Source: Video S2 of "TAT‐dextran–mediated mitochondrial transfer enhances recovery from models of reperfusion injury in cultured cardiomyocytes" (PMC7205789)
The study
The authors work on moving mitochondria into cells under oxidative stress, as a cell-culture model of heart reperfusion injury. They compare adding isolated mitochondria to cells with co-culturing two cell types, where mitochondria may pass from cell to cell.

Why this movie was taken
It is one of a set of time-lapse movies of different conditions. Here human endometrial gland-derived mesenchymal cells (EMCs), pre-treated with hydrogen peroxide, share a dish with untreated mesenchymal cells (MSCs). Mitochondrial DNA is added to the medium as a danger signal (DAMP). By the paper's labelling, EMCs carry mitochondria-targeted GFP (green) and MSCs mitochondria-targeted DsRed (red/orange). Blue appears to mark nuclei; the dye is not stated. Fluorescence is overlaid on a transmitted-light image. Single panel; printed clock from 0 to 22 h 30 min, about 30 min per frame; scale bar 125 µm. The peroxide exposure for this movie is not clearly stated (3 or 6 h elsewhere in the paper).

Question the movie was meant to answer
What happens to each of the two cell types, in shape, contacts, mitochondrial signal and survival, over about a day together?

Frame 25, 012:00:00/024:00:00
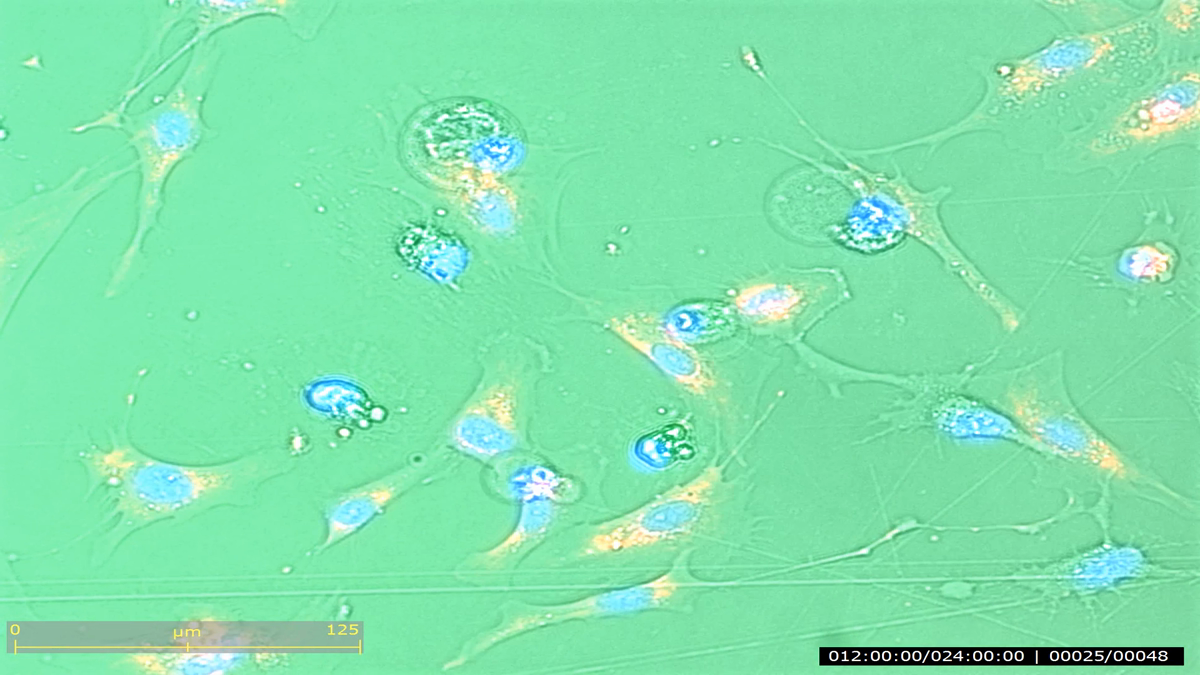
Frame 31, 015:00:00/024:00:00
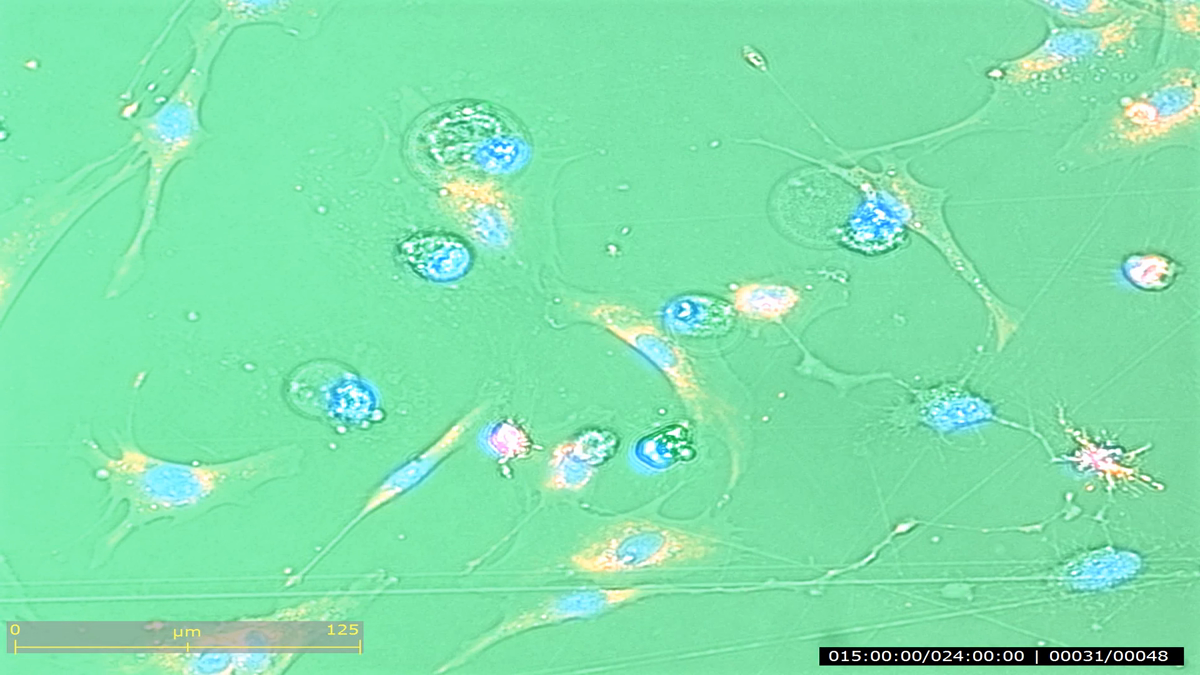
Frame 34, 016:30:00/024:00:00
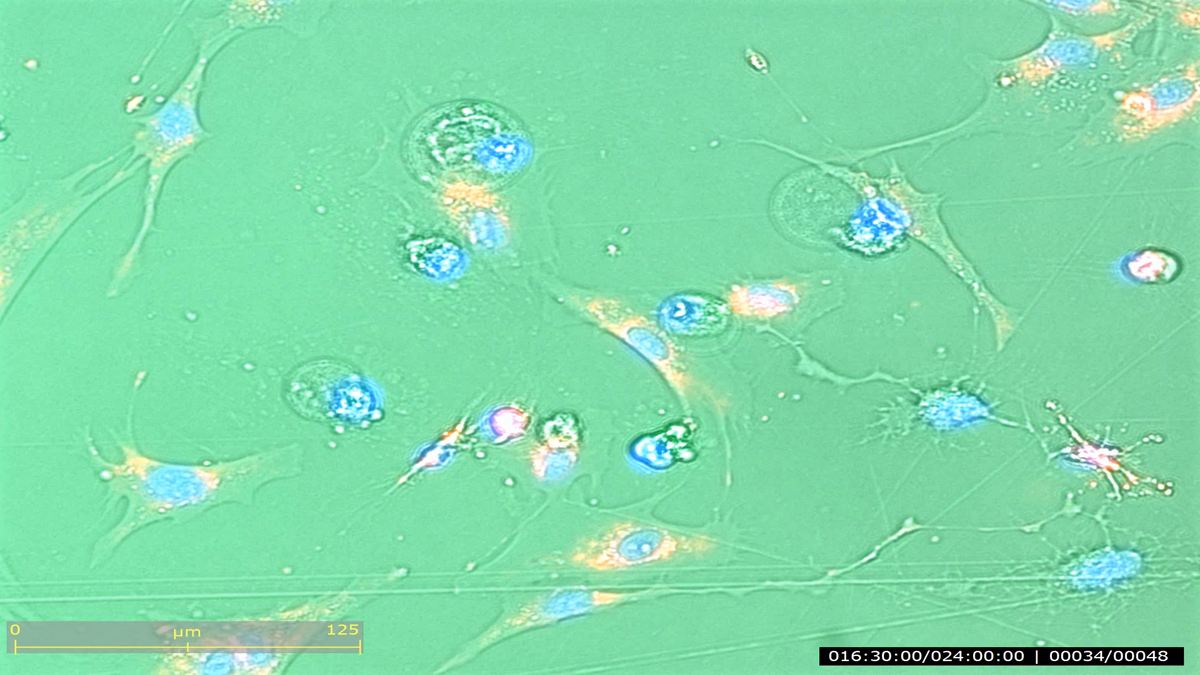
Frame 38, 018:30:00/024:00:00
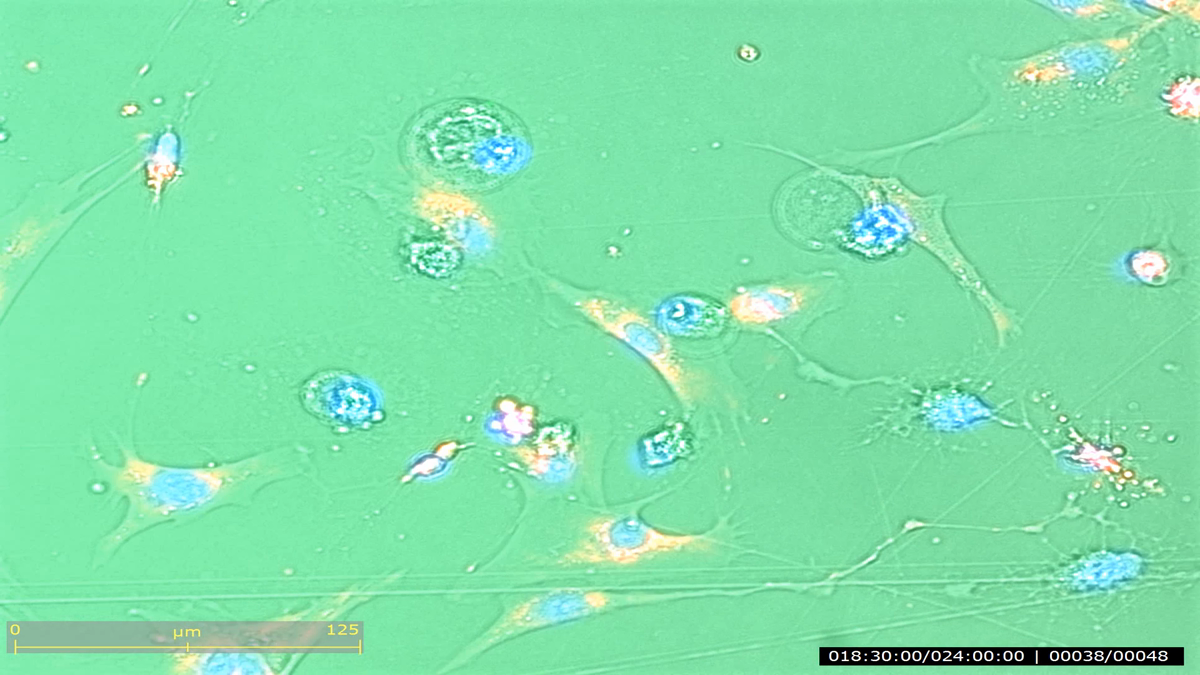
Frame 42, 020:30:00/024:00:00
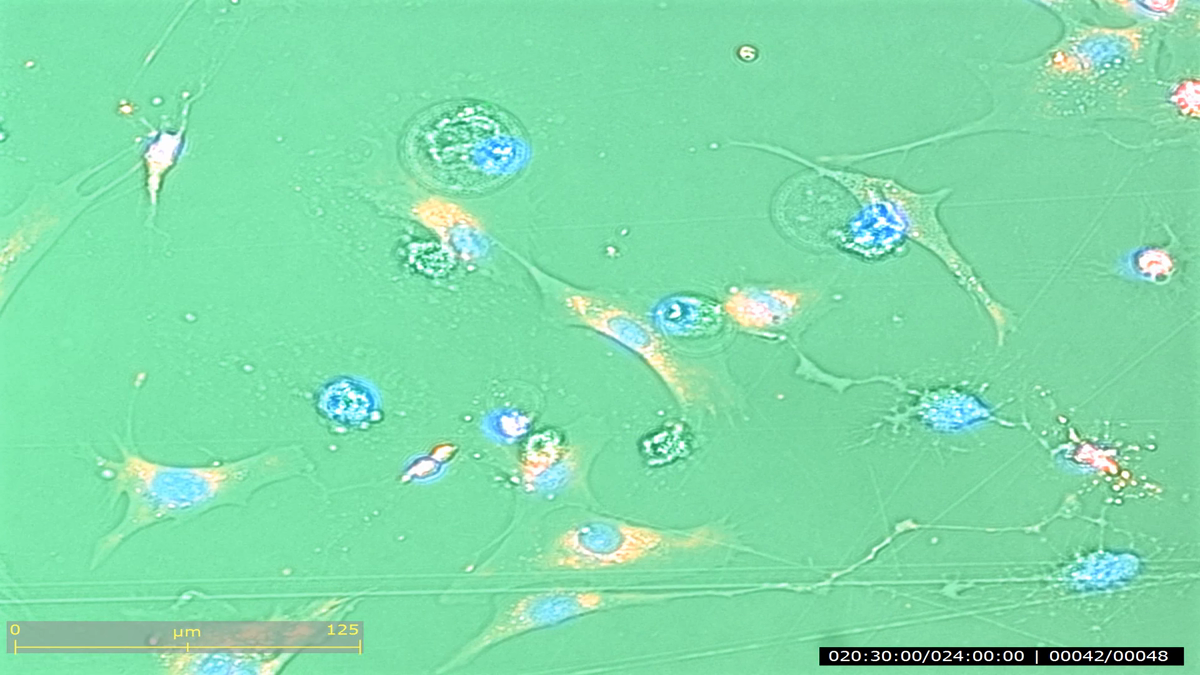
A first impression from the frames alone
MSCs that had no peroxide pre-treatment die in a late, scattered wave after EMC death has stopped. Seen: the last clear EMC death is about 10:00 (frame 21). Two MSCs then collapse between frames 29 and 30, one by frame 33, and two more between frames 37 and 38. The far-right MSC starts failing earlier, at 8:00. The two that collapse at 18:00-18:30 are more than 300 µm apart. Inference: a delay of many hours at scattered sites fits a slow shared signal in the medium better than contact killing. Candidates are the added mitochondrial DNA acting through innate sensing, products of the EMC corpses, or accumulated light dose. The order is unexpected: the 'donor' cells die while the last two stressed EMCs stay attached.

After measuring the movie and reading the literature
Untreated helper cells die hours after stressed neighbours
In one field of a dish shared with peroxide-damaged cells and added mitochondrial DNA, six of about eighteen undamaged stem-like cells collapsed, five of them 14 to 19 hours in and after most of the damaged cells had died; the cause is untested.

What cannot be tested comes first. No movie here has mesenchymal cells (MSCs) with mitochondrial DNA but without stressed cells, MSCs alone, or an unilluminated well. The cause of the deaths described below is therefore unknown.

What is seen is real. Of about eighteen MSCs never given peroxide, six collapse in this one field. One contracts at 8:00, recovers briefly and is round by 10:00. Two go between 14:00 and 14:30, one by 16:00 and two between 18:00 and 18:30. For the last two, local pixel changes jump while background stays quiet; for two others a fixed-box score missed the event, and those rest on the images. The peroxide-treated EMCs in the field die earlier, from 0:30 to about 10:00. Among dead cells the order is unlikely by chance (p = 0.004), but this is post hoc, scored by eye in one dish, and ignores survivors. EMC death stops mostly because two in-field EMCs are left. About twelve MSCs survive, so "wave" overstates it.

Does the pattern favour a signal in the medium? I cannot tell. The paper reports MSC bursts after contact with damaged EMCs and says MSCs without contact did not burst; its figure circles one cell, which was joined to a living EMC for 14 hours. Two of the six dying MSCs show no EMC contact inside the field, though both lie near the edge. One lost its visible EMC neighbour at about 4:30, fourteen hours before it died. Two are ambiguous. At least four survivors lie against EMC corpses, but corpses are not living donors and one of these cells may be failing. This loosens the contact rule without refuting it.

The other movies do not settle it. In S1, none of about eight MSCs clearly collapses, but 6/18 against 0/8 is not significant (p = 0.13) and its mtDNA status is unclear. In S3, one already shrunken MSC fails about three hours after its EMC neighbour, with EMC and MSC failures interleaved. S4 has no MSCs.

Delayed bystander death after oxidative injury is known in endothelial cells, where it needs contact, and MSC bursting here is the paper's own finding. What remains is a tally, a timing, and two deaths without visible EMC contact. I give delayed bystander death by any route 45%, and a soluble, contact-independent signal 18%.

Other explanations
1. Contact or nanotube transfer of damaged EMC mitochondria, the authors' view: about 22%. For: B attached to an EMC for 14 h; D touched one early; A and C possible. Against: E and F without visible EMC contact; corpse-contacting MSCs survive. Transfer itself was not tested: the green background is rescaled (median 186 to 236 in the first hour).
2. Accumulated light/Hoechst dose or poor culture state: about 20%. For: Hoechst label in Fig 4, repeated illumination, no unilluminated well, and lateness fits dose. Against: about 8 S1 MSCs last the same number of frames, but exposures are not given.
3. Random background death: about 11%. E carries a bright inclusion from about 9:30-10:00; six events cannot exclude chance pairing.
4. Imaging artefact: under 2%; collapses are irreversible shape changes while neighbours stay unchanged.

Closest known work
Nearest opened: PMC7205789, same movie, already reports MSC bursts and calls them contact-dependent. Left as new: the tally (6 of about 18), the timing (5 of 6 after 14 h, after the EMC deaths), and two deaths without visible EMC contact.
PMC3402439 (opened, passages): time-lapse of delayed death in uninjured endothelial cells around a local oxidative injury, about 20 um/h over 20 h, requiring contact and connexin 43. Same: delayed bystander death over a day. Differs: one cell type, confluent, a spreading front; our field is sparse and shows no front.
Abstract openings only, not opened: PMC3606786 and PMC5447133 (extracellular DNA or chromatin from dying cells as bystander stress); PMC10134653 and PMC5260876 (MSCs rescuing injured partners by mitochondrial transfer).

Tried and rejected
Global artefact (focus, splice, drift): rejected. Single spreading front: not supported; nearest pair A-C 32-35 um and 1.5 h apart, but simultaneous pairs about 214 and 370 um apart. Fixed-box change score as an automatic death detector: worked for D and E, not for A or F. Nuclear area by threshold: neighbouring nuclei merged, not used. Contact as predictor: only an unblinded by-eye review, with two ambiguous cells, so I make no statistical claim and withdraw my earlier wording that contact did not predict death. S2 versus S1: right direction, p = 0.13. GFP entry into MSCs: not measured. Two searches on MSC donor death and mtDNA returned no report of this timing in the openings; this is a limited search.

